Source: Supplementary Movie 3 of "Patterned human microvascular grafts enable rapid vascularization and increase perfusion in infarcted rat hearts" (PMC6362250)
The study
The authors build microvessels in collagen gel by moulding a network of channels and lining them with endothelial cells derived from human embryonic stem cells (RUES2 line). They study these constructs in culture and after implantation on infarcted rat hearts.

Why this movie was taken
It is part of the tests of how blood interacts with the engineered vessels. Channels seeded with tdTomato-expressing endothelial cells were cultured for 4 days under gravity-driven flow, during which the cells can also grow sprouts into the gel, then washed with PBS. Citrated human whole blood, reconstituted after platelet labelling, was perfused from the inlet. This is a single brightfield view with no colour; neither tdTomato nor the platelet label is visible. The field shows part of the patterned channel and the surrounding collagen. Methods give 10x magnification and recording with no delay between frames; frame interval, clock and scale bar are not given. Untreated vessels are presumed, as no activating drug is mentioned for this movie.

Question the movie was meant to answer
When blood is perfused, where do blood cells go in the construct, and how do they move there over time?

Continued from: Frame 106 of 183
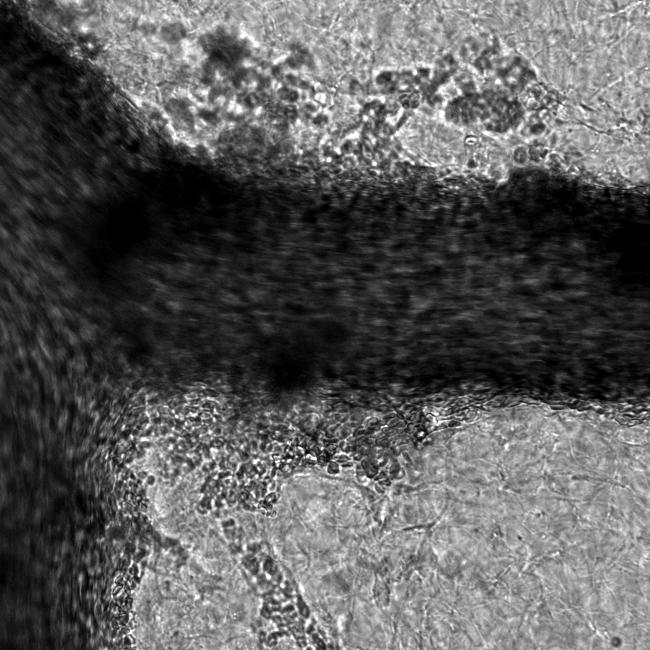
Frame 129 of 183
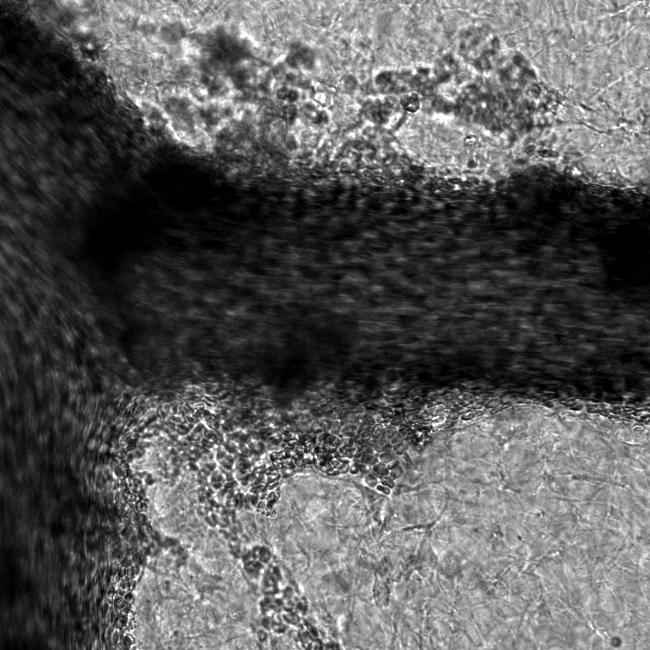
Red cells continue to move and repack within the spaces already filled, without opening a new route into the gel. Inside the arch, the compact ribbed oval has loosened and spread toward the dome into the outer limb, losing its sharp border. It is being pushed along by cells still entering through the angular outline. A mass that deforms like this fits reversible rouleaux or crowded cells better than a fixed clot.

The crisp cluster at the inner end of the angular outline behaves differently. It has grown into a compact clump about two cells across and holds its place while cells pass it. A second crisp group at the base of the dome's limb also barely moves. Both may be lodged at narrowings or adherent; brightfield cannot identify platelets in them.

Below the branch, cells in the pocket press into polygonal, close-packed ranks, as expected if plasma drains into the collagen faster than cells can leave. The far lobe has pushed about one cell width into the base of a thin process, whose narrow remainder stays empty: perhaps a sprout too tight to admit them, or just a fibre. The column keeps streaming outward between its two lines, so the crowding beside it has not blocked it.

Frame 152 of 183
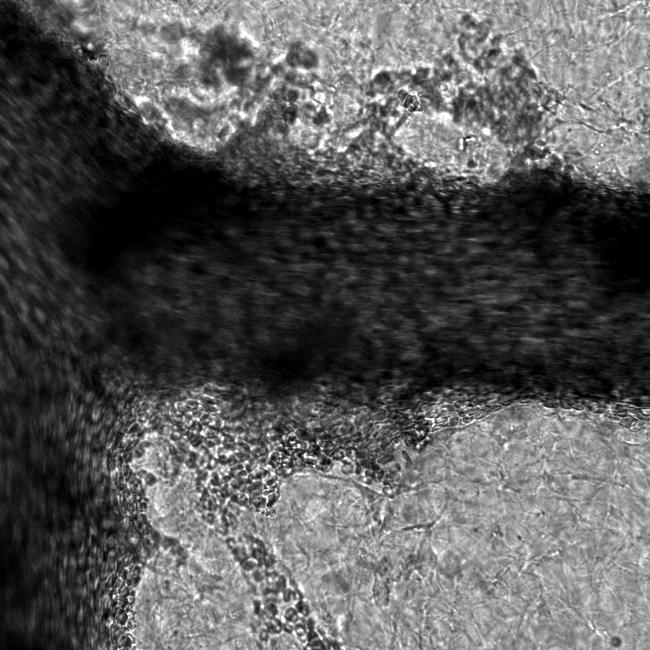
Red cells are loosening in some places while staying fixed in others. In the lobe below the branch, the polygonal ranks have broken up, and cells have withdrawn from part of the base of the thin process, uncovering the lobe's smooth edge. Local pressure has probably shifted, drawing some cells back. Yet a dense group in the same lobe, and cells rimming the clear patch at the dividing corner, hold their places, so some lasting lodging or adhesion remains likely. The column continues to stream outward, at about one and a half cell diameters per frame.

Along the arch, the once compact patch has spread into a broad packed zone that still creeps toward the dome, weakening the case for a clot there. Its crest has edged outward by about one cell. The fixed cluster at the inner end of the angular outline has grown a little more and become ragged.

A second bright oval body has left the channel wall and moved along the route taken by the first, stopping beside it in the gel island, and a third is just appearing at the wall. Cells that repeatedly follow one track and halt at one point suggest a narrow preformed passage with a tight or blind end. Red cells are most likely, though leukocytes are possible.

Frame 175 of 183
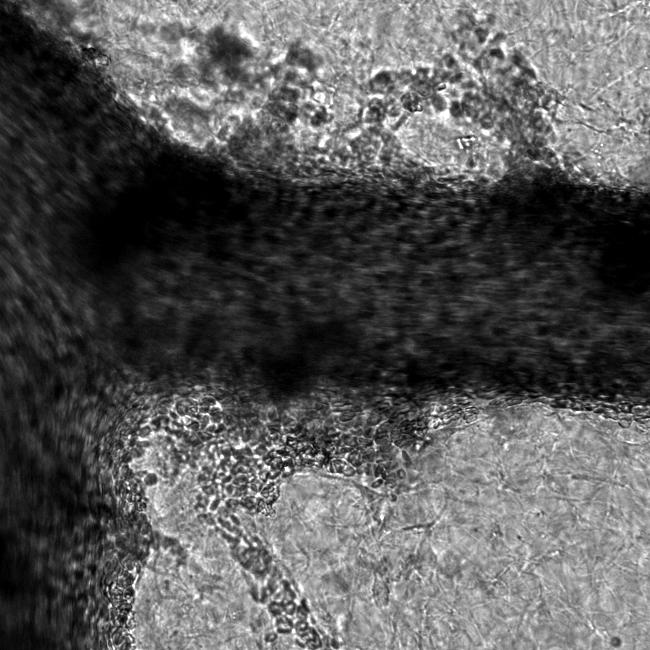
Red cells keep moving within the spaces already filled, and no major new route has opened. In the arch, part of the former ribbed patch on the outline side has loosened into separate cells and short files, while the limb at the dome end has filled densely. Cells are therefore still being passed from the outline toward the dome, and a lasting clot across the loop is unlikely.

The cluster at the inner end of the angular outline has again held its place while neighbours rearranged around it. In a companion movie with the platelet label, which matches this field (Supplementary Movie 6), CD41a signal lies within about one cell of this spot, so it probably contains platelets. The relative timing of the two movies is not known.

In the gel island, the second bright body has narrowed to a beaded thread, and the third has travelled the same route and stopped beside it. The bodies are probably red cells deformed in a passage too tight to clear.

Below the branch, the column still streams outward between its two lines but more slowly, falling to about one cell diameter per frame. Pressure may be falling or its outlet may be filling. The remainder of the thin process stays empty.

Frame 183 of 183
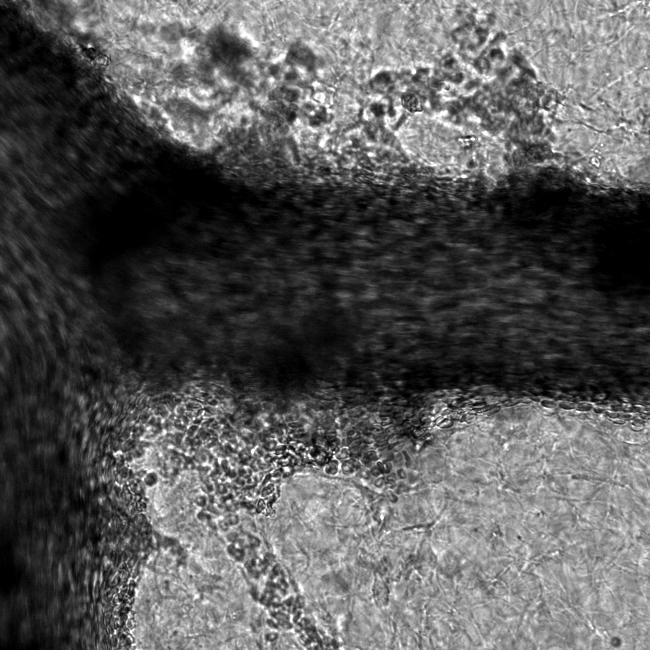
Red cells end the movie still moving through the lumen and side spaces, with no major new route opened. Below the branch, the column keeps its course and still carries cells away from the pocket, but at only about half a cell diameter per frame, the slowest so far, whereas the lumen streaks have not shortened further. The added resistance therefore probably lies in this side path or its outlet.

Cells rimming the clear patch at the dividing corner, those along the wall across the junction, and the cluster at the inner end of the angular outline have not moved. In the matching platelet-label movie, CD41a signal lies close to all three, which favours platelet attachment. In other engineered vessels, platelets adhere to collagen exposed through small gaps in the endothelium without forming thrombi [PMC6918119]; that could apply here. The bright bodies in the gel island also stay put, with no such signal beside them, so they are probably trapped cells. A few small bright profiles just beyond the arch may be escaped cells or another focal level.

Overall, blood enters selected preformed spaces, most likely perfusable sprouts plus some broader pockets, while the surrounding collagen largely excludes it. Confirming an endothelial lining would require the tdTomato signal.

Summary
Endothelial cells lined a collagen channel and probably extended hollow sprouts into the gel. Times are frame numbers, as no interval is given. Blood displaced PBS from the lumen from frame 3 and divided at the junction by frame 4; lumen flow then slowed, with streaks about half as long by frames 15–24 and steady afterwards. From frames 4–5, red cells entered a pocket at the dividing corner. By frame 12 they travelled in single file from it between two pre-existing lines, and by frame 18 formed a nearly continuous column, which kept streaming outward to the end. Across the channel, cells crossed the wall by frame 15, entered an angular outline by frame 18 and passed beyond it by frame 24. A third path opened from a dome-shaped recess by frame 37. The two paths approached around a gel island by frame 60, but the inner gap closed only at about frames 93–100. Most collagen stayed free of cells.

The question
Red cells go first through the patterned lumen, then into selected side spaces: a pocket and column at the dividing corner, and an arch plus a blurred deeper group beside the opposite wall. Movement differs among them. The column carries cells away from the pocket at about one and a half cell diameters per frame, slowing to about half a diameter at the end, so it probably has an outlet beyond the field. In the arch, cells creep in from the angular outline toward the dome; the dome's limb first filled inward, stalled, then drifted back once the sides joined. The blurred group's far tip stops and packs. Fixed dark areas in the lumen probably mark cells collecting above or below it. The movie answers the question well for red cells in this plane. It does not show whether endothelium lines these spaces, so clefts remain possible beside true sprouts.

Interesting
First, cells in the arch pack into ribbed ranks (frames 37–106) that later loosen and spread toward the dome. Cells enter with little visible exit, so plasma seeping into collagen may concentrate them, with rouleaux at low shear. The reversible packing is clear; the cause is a moderately confident guess. Fluorescent dextran and washed red cells without plasma proteins would test it.

Second, one side path flows through while others stall. The column never visibly stops, but slows over the last 10 or so frames while the lumen does not, perhaps because its outlet is filling. I am fairly sure of the direction and slowing, less of the cause. A wider field with cell tracking at different inlet pressures would help.

Third, some cells stay fixed while others pass: a cluster at the inner end of the angular outline, growing from about frame 83, and cells at the dividing corner and the wall across the junction. A companion movie that matches this field (Supplementary Movie 6) has CD41a signal close to these places, so platelets are probably attached; its timing relative to this movie is unknown. Three bright bodies entered the gel island in turn (about frames 52, 136 and 152), took the same route and stopped together, with no CD41a signal beside them. They are probably red cells caught in one tight passage. Simultaneous imaging of CD41a and tdTomato, with optical sectioning, would test both readings.

